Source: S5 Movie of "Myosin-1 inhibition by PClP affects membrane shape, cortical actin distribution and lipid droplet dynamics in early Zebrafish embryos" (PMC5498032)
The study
The authors treat 1-8 cell zebrafish embryos with PClP (pentachloropseudilin, 2.5 µM), an inhibitor of myosin-1 motor activity, and examine cell division, the cell surface, cortical actin and lipid droplets.

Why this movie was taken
To track individual lipid droplets in a region on either side of the first cleavage furrow. Live embryos in side view, bright field, no fluorescent marker. Left: control; right: PClP-treated, with drug normally added as the first furrow was forming. Coloured lines are the tracks of single droplets, drawn by software; colours carry no stated meaning. Insets: full view of the blastomere from the side. Stated interval 8 s; the printed clock runs from 0.0 to 26.7 min. Scale bar 50 µm.

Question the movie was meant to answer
How do lipid droplets move relative to the first cleavage furrow, and does this differ between control and PClP-treated embryos?

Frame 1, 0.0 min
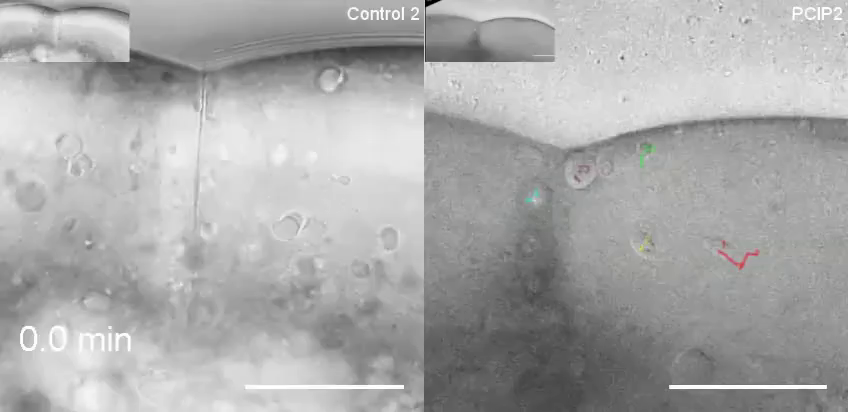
The first cleavage is splitting the zebrafish blastodisc, the yolk-poor cytoplasm on top of the yolk, into two blastomeres. In such embryos an actomyosin band draws in the surface, and a microtubule array probably guides vesicles that add new membrane to the deepening furrow (PMC2686166). Cleavage stops short of the yolk, so the daughters stay joined below. Lipid droplets, refractile stores of neutral lipid, lie in this cytoplasm and can be carried by flow, motors or the moving cortex; in other zebrafish work their recruitment needed actomyosin turnover rather than microtubules, although microtubules did affect their motility (PMC4650301). Myosin-1 links membrane to actin, so inhibiting it with PClP tests whether that link helps move droplets relative to the furrow.

In the control, the furrow is already well advanced: below the surface notch, a thin, straight boundary runs about 50 µm into the cytoplasm, probably the apposed membranes of the two daughters. Droplets several micrometres across lie on both sides, a few close to it. The treated embryo has also indented, so furrowing has started, but only a diffuse dark zone lies beneath the notch. Its furrow may be shallower or less organised, though stage, focus or orientation could also explain this. One large droplet sits just under the notch. Short tracks are already drawn in the treated embryo at time zero, so they cannot be read as movement since the movie began.

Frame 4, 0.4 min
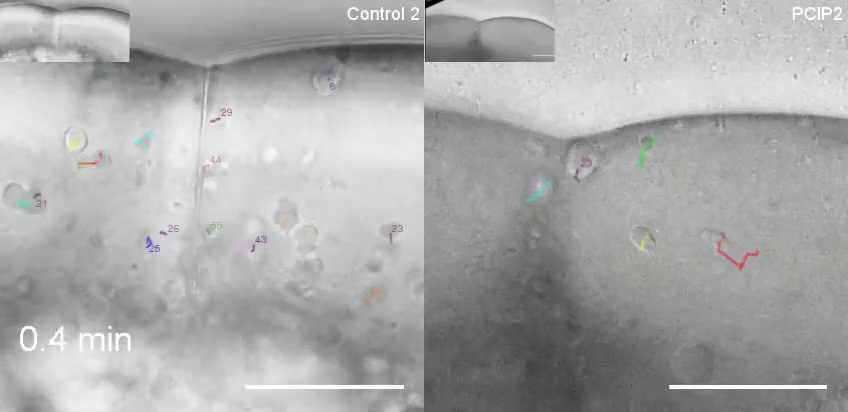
Droplets in the control are already being jostled over a few micrometres within seconds, but show no shared drift toward or away from the furrow. One near the furrow reverses direction, and a touching pair farther out shifts so that its members lie side by side. Such short, inconsistent steps suggest local stirring of the cytoplasm or brief motor pulls rather than a steady flow, though the time is too short to decide.

The control furrow now shows two parallel lines, consistent with the facing membranes of the daughters, and can be followed to about 70 µm. A focus change after the first frame probably accounts for much of this, so it does not measure ingression.

In the treated embryo, the notch and upper droplets rise together by 2–3 µm, probably passive movement or drift. The large droplet stays beneath the notch, and no distinct boundary has appeared there.

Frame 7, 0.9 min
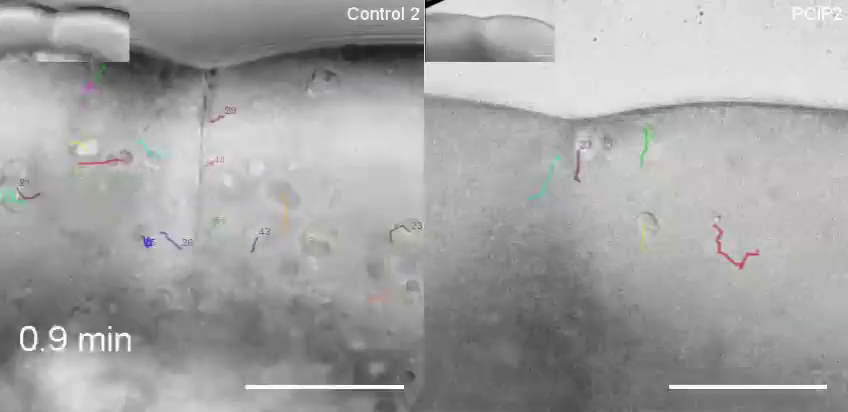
In the control, some droplets make larger, directed moves while the furrow stays put. On one side, a droplet about 35 µm from the furrow shifts roughly 8 µm toward it, mostly in one short jump near 0.7 min, and a deeper neighbour moves about 6 µm inward and toward the yolk. On the other side, one droplet rises about 8 µm and another moves outward, while those beside the furrow barely shift. Such uneven motion argues against whole-embryo drift and is probably motor transport or local flow. However, the jump coincides with a focus change, so part of it could be mistaken linking. No common direction across both sides is established.

In the treated embryo, notch, nearby surface and droplets rise together by about 4–6 µm, mostly by 0.6 min, then nearly stop. This supports passive displacement, so these long tracks are not evidence of transport. No distinct boundary appears beneath the notch, but refocusing prevents judging furrow depth.

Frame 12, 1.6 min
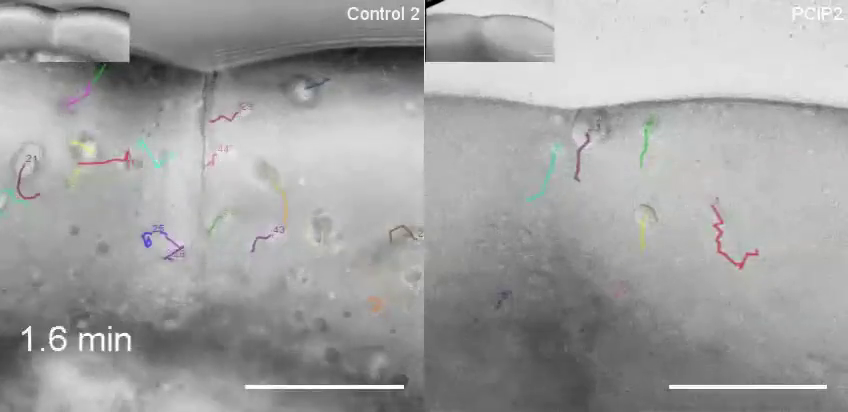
Droplets in the control keep moving individually while the furrow holds its position, and direction varies even within one daughter. On the side carrying tracks 29 and 43, a large droplet just under the surface moves about 6 µm toward the furrow, fastest before 1.2 min, and a deeper one rises and shifts inward by about 8 µm. Yet droplets 29 and 43, closer to the furrow, step outward by about 4 µm. Across the furrow, 26 turns back after approaching and another near the surface moves outward. These opposing paths fit local flow or motor pulls better than one stream toward the furrow, though depth changes could contribute.

In the treated embryo, the droplets still rise together by about 3–6 µm and the surface rises somewhat less, so the earlier near-stop was only a pause. This remains mostly passive tissue movement or drift. The large droplet now lies closer under the notch, possibly shifted relative to the cortex, but it does not show how deep the furrow is.

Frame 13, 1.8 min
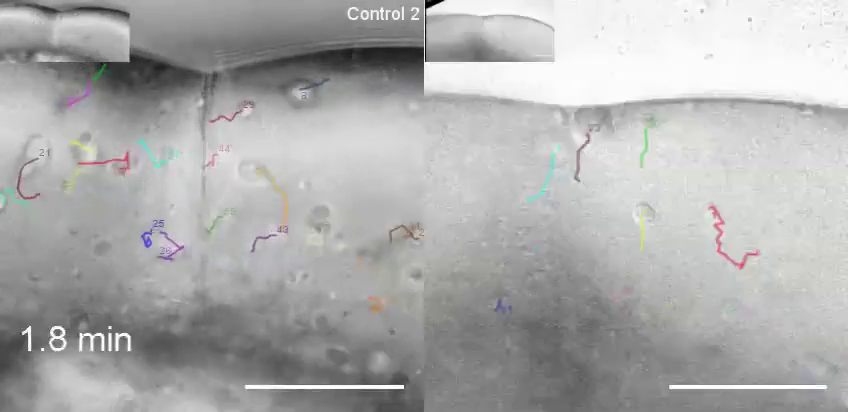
Droplets on both sides of the control furrow now take steps toward it, while their neighbours hardly move. The deeper droplet that was already rising on the side with tracks 29 and 43 turns inward and travels about 5–6 µm, to roughly 15 µm from the furrow. Across it, droplet 21 rises and shifts inward by about 4 µm, though it remains more than 50 µm away. Droplets 29 and 43 barely move, with any shift slightly outward, so inward movement is still selective. About 0.5 µm/s is compatible with microtubule motors, but local flow could carry droplets as fast, and this movie shows neither cytoskeleton nor flow.

In the treated embryo, the shared rise has stopped: the tracked droplets move by only 1–2 µm and the surface holds level. Droplets and surface stopping together again points to passive displacement or drift. The large droplet beneath the notch looks different, but refocusing makes its apparent shift unreliable.

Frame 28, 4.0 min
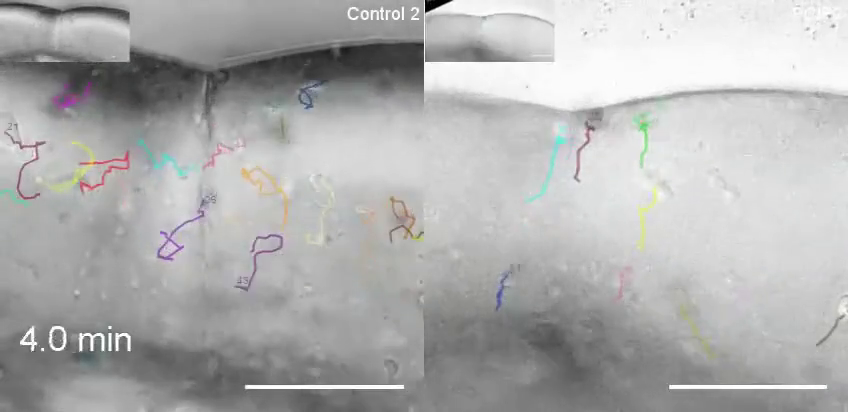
Droplets in the control now move in opposing directions. Droplet 26 turns and travels about 20 µm up and inward between roughly 2.1 and 3.3 min, then stays at the furrow boundary, creeping slightly upward. Droplet 43 reverses its outward course, ending about 12 µm from the furrow and nearer the yolk, and another shallower droplet steps inward by about 9 µm. Yet 21, 29 and 44 move outward, and so does the droplet that jumped inward near 0.7 min. Droplet 26's 0.3 µm/s run fits motor transport or local flow, and its arrest suggests capture or obstruction at the boundary. Mixed paths could also come from circulating cytoplasm.

The treated embryo is still furrowing: its shoulders rise while the notch sinks, deepening the indentation from about 2–3 to 6 µm. Several deeper droplets rise 7–10 µm, and one new, faint track runs about 20 µm upward and toward the furrow plane. Because the notch does not rise with them, passive lifting no longer explains all movement. Droplets under the notch mostly stall.

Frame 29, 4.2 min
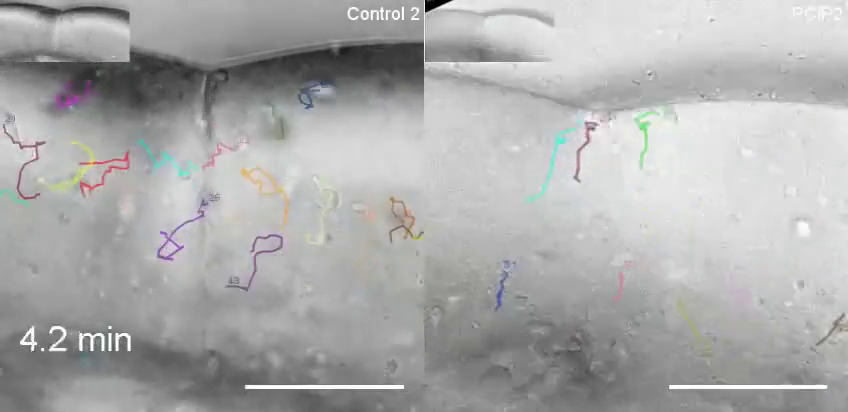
Droplet 43 in the control keeps closing on the furrow, moving about 3 µm toward it in roughly 8–16 s, to within about 7 µm. Droplet 26 remains at the boundary and most other droplets barely move. Because this step is nearly sideways while its neighbours stay still, motor transport or a very local flow is more likely than a broad stream. The persistence of 26 at the boundary fits its capture or obstruction there.

In the treated embryo, the notch and shallow droplets on both sides shift the same way along the surface, the droplets by about 3–5 µm. That carries one droplet toward the original furrow plane and another away from it, while deeper droplet 31 hardly moves. One shoulder rises as the other falls, so the blastodisc has probably tilted or its outer layer slid passively. A strong focus change accompanies this and one droplet's track disappears, so neither droplet loss nor further furrowing can be inferred.

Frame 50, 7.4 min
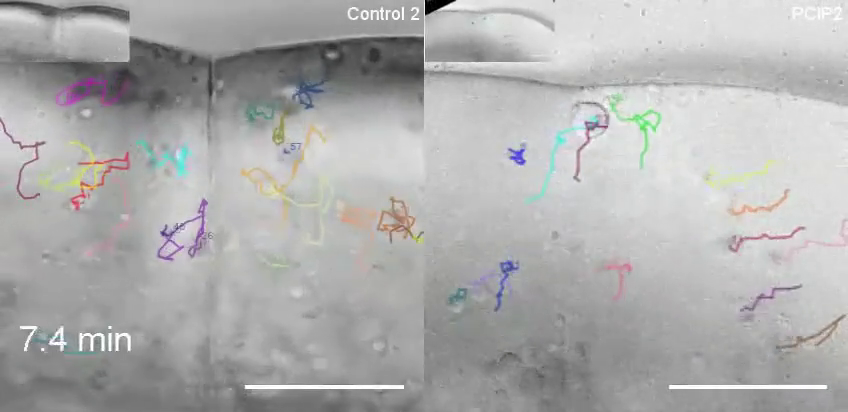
The control furrow deepens briefly and rebounds. The notch rises slowly until about 6.2 min, sinks about 6 µm by 7.0 min while its shoulders sink only about 2 µm, then springs back about 7 µm by 7.4 min. This fits a pulse of furrow contraction followed by recoil, though a passing tilt could contribute. Droplet 26 leaves its resting place on the boundary and drops about 15–18 µm yolkward in two steps, one between 4.5 and 4.8 min and one as the notch sinks, then partly climbs back as it rebounds. This weakens fixed capture, and part of the motion may be furrow deformation rather than motor transport. Two shallow droplets, one per daughter, move about 8–12 µm inward, while another moves upward and outward and one deeper droplet heads yolkward and outward, so directions remain mixed. Droplet 43's track ends, so its arrival at the furrow is unknown.

In the treated embryo, the surface indentation nearly flattens, mainly after 5.7 min, reversing the earlier deepening. The furrow may be regressing, though blastomere relaxation or tilt could also flatten it. On one side, several droplets travel in parallel, up to 20 µm toward the furrow plane at roughly 0.1 µm/s. Droplet 31 and the central ones barely follow, favouring a regional cytoplasmic flow over rigid drift. The large droplet stays behind as the notch rises, so it is probably not tethered to the surface.

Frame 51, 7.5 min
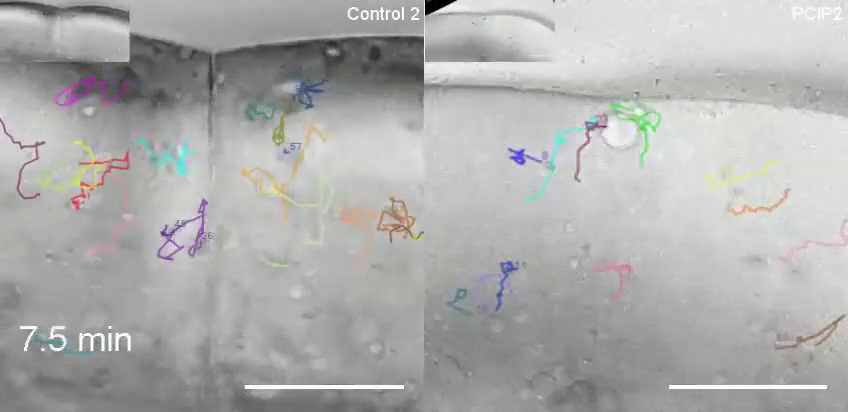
In the treated embryo, the shallow cytoplasm beneath the former notch slips sideways abruptly, far too fast and too much in parallel to be droplet transport. Between two frames about 9 s apart, the large droplet, a smaller shallow droplet beside it and the surface dip all shift roughly 8–10 µm in the same direction, and the large droplet drops about 3 µm. Deeper droplet 31 and tracked droplets farther out on the other side barely follow, so the blastodisc was not simply carried along as a whole. A roll of the embryo that moves the crown most, or a different optical plane, is more likely than motors or flow. The large droplet keeps its place beneath the dip, and the furrow shows no measurable progress or regression. Refocusing accompanies the shift, turning the droplet from dark-rimmed to bright, so the loss of two tracks farther out probably reflects failed linking rather than droplet loss. The slower movement toward the furrow plane before this was uneven, so regional flow there remains possible.

In the control, the furrow is unchanged apart from a rise of about 1 µm that continues the recoil of its notch, and droplets make at most small steps, with 26 still near the boundary.

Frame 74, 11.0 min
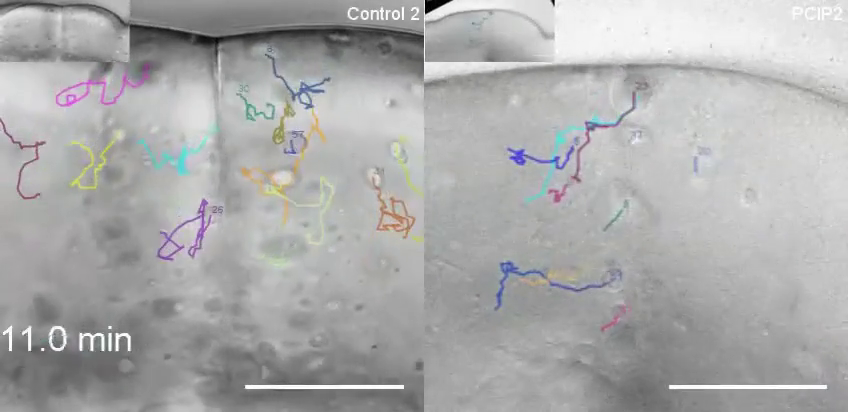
Both blastodiscs are rounding up: in the wide views their flanks steepen together, so this is probably a cell-cycle-linked change of shape and not a drug effect. In the treated embryo, rounding erases the furrow indentation and leaves a single dome, its surface about 10 µm above the former furrow. This strengthens the case for regression, but rounding or tilt could hide a shallow furrow. Droplets are gathering beneath the crown: 31, earlier almost still, travels about 30 µm toward the former furrow plane, fastest near 8.5 min (about 0.2 µm/s) and then slowing, and a deeper droplet on that side also runs inward. With the large shallow droplet and others at middle depth, they now form a loose column below the former notch. Since 19 barely moves, regional flow is more likely than another roll. The large droplet rises about 12 µm, roughly with the surface, weakening the idea that it is untethered; track 23 ending on it may be a linking error.

In the control, the furrow persists while the surface rises about 4 µm and the deep cytoplasm about 6–8 µm. A droplet close to the furrow moves in by about 7 µm to reach the boundary by roughly 9.3 min, then stays. Droplets 8 and 30 and two outer ones also move surfaceward and inward. Inward movement is now more common, but 57 lags, suggesting selective transport or local flow.

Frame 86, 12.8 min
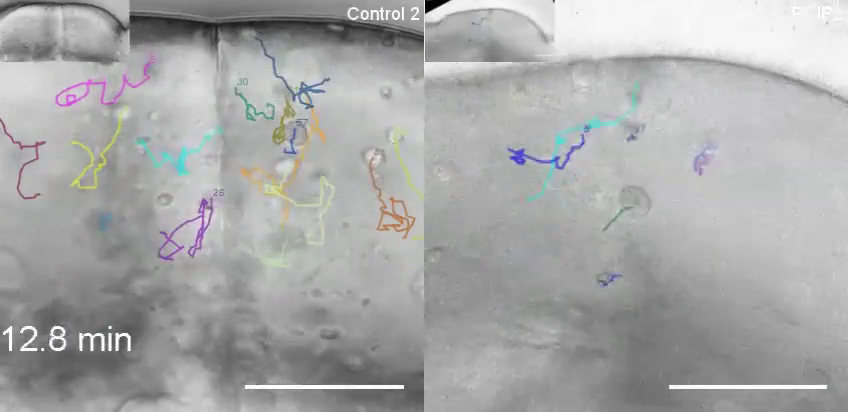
The control blastodisc keeps rounding up while its cleavage holds, and much of the droplet movement is now shared lift. The notch rises about 4 µm, at least as much as its shoulders, the flanks steepen in the wide view, and 57, 26 and the outer droplets climb too. Individual jostling has fallen to less than half of its level before 7 min, from about 1.5 to about 0.65 µm in half a minute. This resembles the inactive state described for droplets in cleaving zebrafish embryos, which partly overlaps cleavage (PMC4650301). Only a few droplets exceed the lift: 8 and one in the other daughter move about 7–8 µm, mostly toward the surface and slightly inward. The inward trend is therefore weaker than it looked. The boundary between daughters persists beneath a notch only about 2 µm deep, so a flatter surface alone would not prove regression.

The treated embryo also rounds further and keeps its single dome with no visible boundary, which still favours a failed furrow. The droplet column persists beneath the crown, and gathering into it is slowing: 31 drifts only 2–3 µm, although droplet 6 advances about 5 µm upward and inward, and a deep droplet rises about 6 µm before its track ends near 11.9 min. This fits a waning regional flow. Refocusing probably explains why the shallow large droplet is no longer clear and several tracks vanish.

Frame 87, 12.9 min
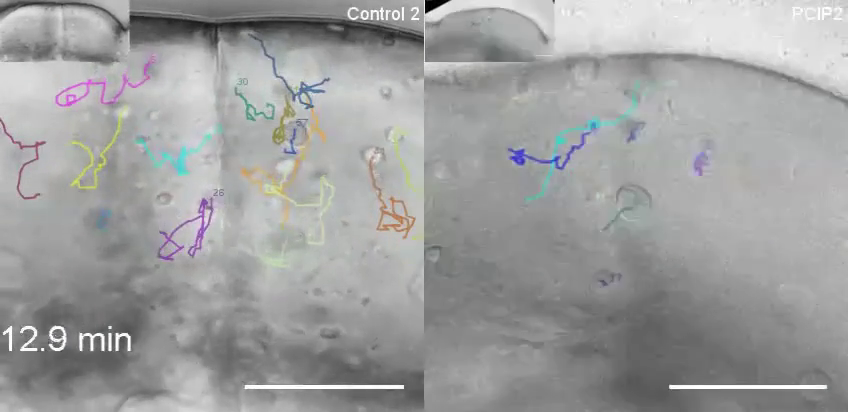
The control daughters hold their cleavage boundary, and most droplets beside it are at rest. One shallow droplet, in the daughter with 30 and 57, steps about 2–3 µm toward the furrow, almost parallel to the surface, while its neighbours stay put. A lone sideways step is not shared lift, so a brief motor pull or very local flow is more likely, though 8 s cannot show a trend.

The treated embryo keeps its smooth dome with no visible boundary. Droplet 6 advances about 2 µm upward and inward, continuing its earlier course, although the surface also rises by about 1 µm. The larger droplet below it and the deep one hardly move, in line with the central gathering having waned. A focus change sharpens these droplets and brings others into view, including one just beneath the surface. They need not have arrived or formed now, which supports refocusing as the reason that the shallow droplet became unclear.

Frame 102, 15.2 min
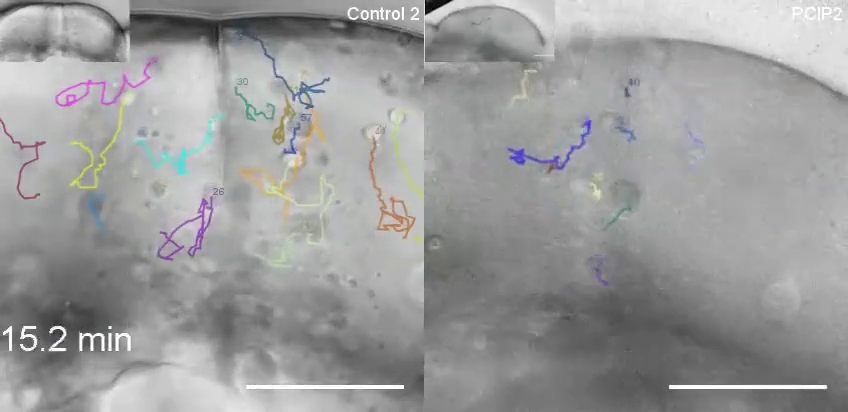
The control daughters keep their boundary while the blastodisc becomes taller and its flanks steeper. The surface has almost stopped rising, with the notch up only about 1 µm, yet the deep cytoplasm and the pale yolk border below it keep climbing, the border by about 5 µm after 13.9 min. The yolk-side cytoplasm is therefore being pushed or drawn toward the surface, probably as part of the rounding. Several outer droplets climb 4–7 µm with it. The shallow droplet that had just stepped inward continues, gaining roughly 5 µm to lie about 5 µm from the furrow. Repeating the same direction over two minutes makes sustained transport or local flow more likely than a single brief pull. Most others, including 30, barely move, so the movement stays selective.

The treated embryo remains a single dome with no visible boundary, and its flanks steepen as well. Its crown rises about 5 µm while the large, deep and outer droplets climb about 2–8 µm, most also shifting the same way sideways. Rounding, with some lift or tilt, explains most of this. Gathering toward the former furrow has largely ceased, but the droplets already there keep their loose column beneath the crown. Droplet 6's track vanishes near 14 min, so its fate is unknown.

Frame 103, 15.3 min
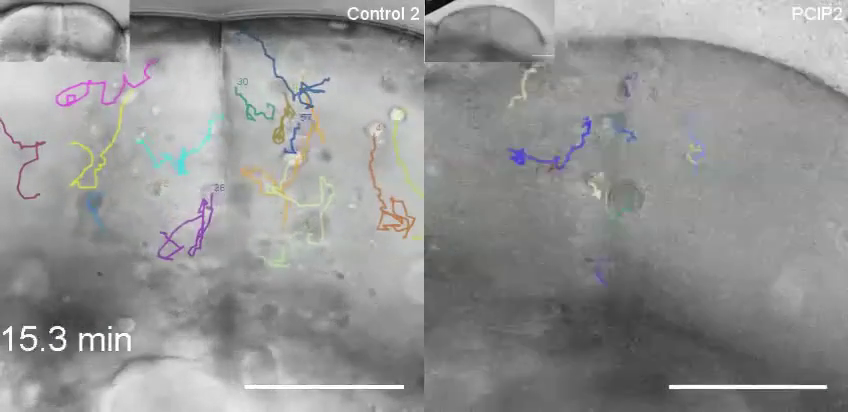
The droplets and cell surfaces in both embryos are essentially at rest over these 8 s, showing no new transport, furrowing or relaxation.

In the control, the two daughters keep their boundary and shallow notch, and droplets on both sides, including the recently advancing shallow one, shift by no more than about 1–2 µm. A pause this brief fits their stop-and-go movement and neither supports nor rules out sustained transport. The boundary looks broader, and a dark band can be followed beneath it toward the yolk. With the droplets and notch in place, this is probably refocusing rather than sudden ingression.

In the treated embryo, the dome stays level with no visible boundary. The large deep droplet, about 11 µm across, regains a distinct outline without moving, while its neighbours also hold position, so the focal plane changed rather than the droplet. The shared rise has paused, and the central gathering does not resume.

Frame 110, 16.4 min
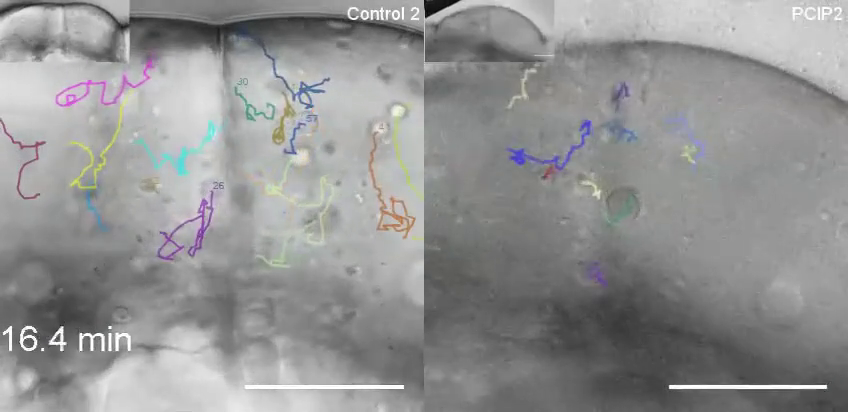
The control furrow starts to deepen again while the deep, yolk-side cytoplasm still rises. The notch sinks by about 1.5 µm as its shoulders stay nearly level, and the pale yolk border and a small round body beside it climb about 3 µm. The cytoplasm between furrow and yolk is thus shortening from both ends, which fits renewed ingression in a rounded blastodisc better than lift or tilt. In zebrafish, most ingression of the first furrow comes in the next M-phase, when the cytoplasm softens (PMC12916326), so the same may be starting here, although nothing marks the cell cycle. Droplets are mostly paused near the intact boundary. A bright one just below 57 shifts about 2–3 µm outward, whereas 26 stays, so droplets are still not drawn inward together. One track ends near 15.8 min, but this need not mean its droplet was lost.

In the treated embryo, the dome stays smooth with no visible boundary and no new indentation, consistent with a failed furrow. Its surface and large droplet settle by only 1–2 µm, slightly reversing the earlier lift, and some shallow droplets shift a few micrometres sideways. Slight relaxation or tilt explains this better than renewed transport toward the former furrow.

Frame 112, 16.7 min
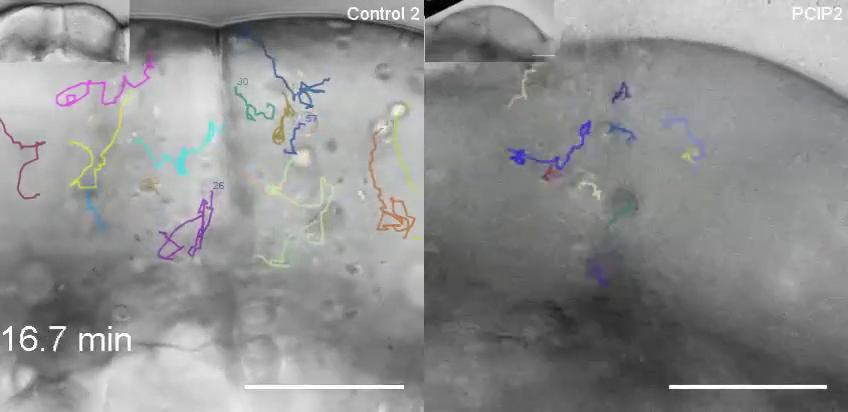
In the control, the slow reshaping continues while droplets rest. The notch sinks by another 0.5 µm or so and the yolk border rises by about 1 µm, both in the direction they were already moving, so furrow deepening and lift of the deep cytoplasm have not paused. The steps are small, but their continuity makes refocusing alone an unlikely cause. The two daughters keep their boundary, and droplets on both sides, including 26 and the bright one below 57, hold position to within about 1 µm. The droplets are therefore quiet while the cell surface is not.

In the treated embryo, the dome remains smooth with no visible boundary, still consistent with a failed furrow. The surface and the large deep droplet both rise by only about 1 µm, roughly undoing the slight settling just before, so this is probably small passive movement or drift. The large droplet loses its sharp rim and becomes a diffuse dark spot almost in place, which reflects refocusing rather than shrinkage or breakdown. Gathering toward the former furrow does not resume.

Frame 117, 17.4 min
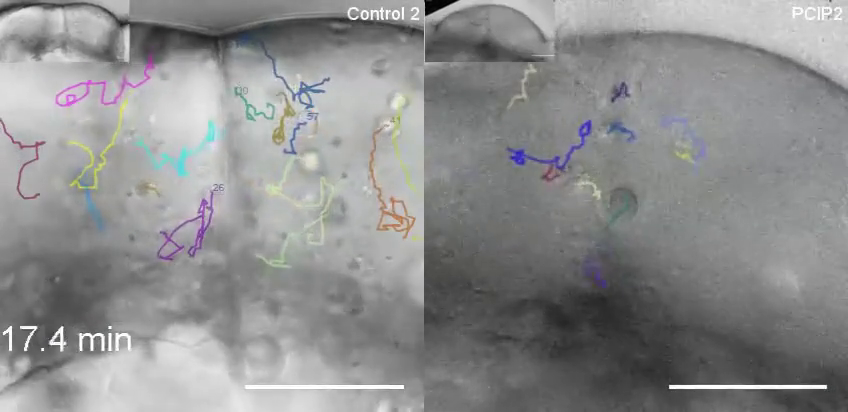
The control furrow is deepening clearly: its notch sinks about 2.5 µm and now lies about 6 µm below the surface 30 µm away, against about 2 µm at 15.2 min. The surface close to the notch follows it by about 2 µm while the farther shoulder stays level, which fits the furrow being drawn in rather than the embryo moving. The yolk border rises another 1–2 µm. Most droplets remain paused beside the intact boundary, but two in the same daughter creep in different directions. The bright droplet below 57 continues outward by about 2–3 µm, and the one next to track 41 rises about 2–3 µm toward the surface, so neither follows the sinking notch. At only about 0.05–0.1 µm/s, slow local flow is a good candidate, though stop-and-go motor transport also fits. Droplet 26 holds its place near the boundary.

The treated embryo remains a smooth dome with no visible boundary and does not furrow at the time the control does, still consistent with a failed furrow. Its surface rises by about 1–2 µm, while the large deep droplet regains its rim almost in place, supporting the earlier refocusing explanation. Gathering toward the former furrow does not resume.

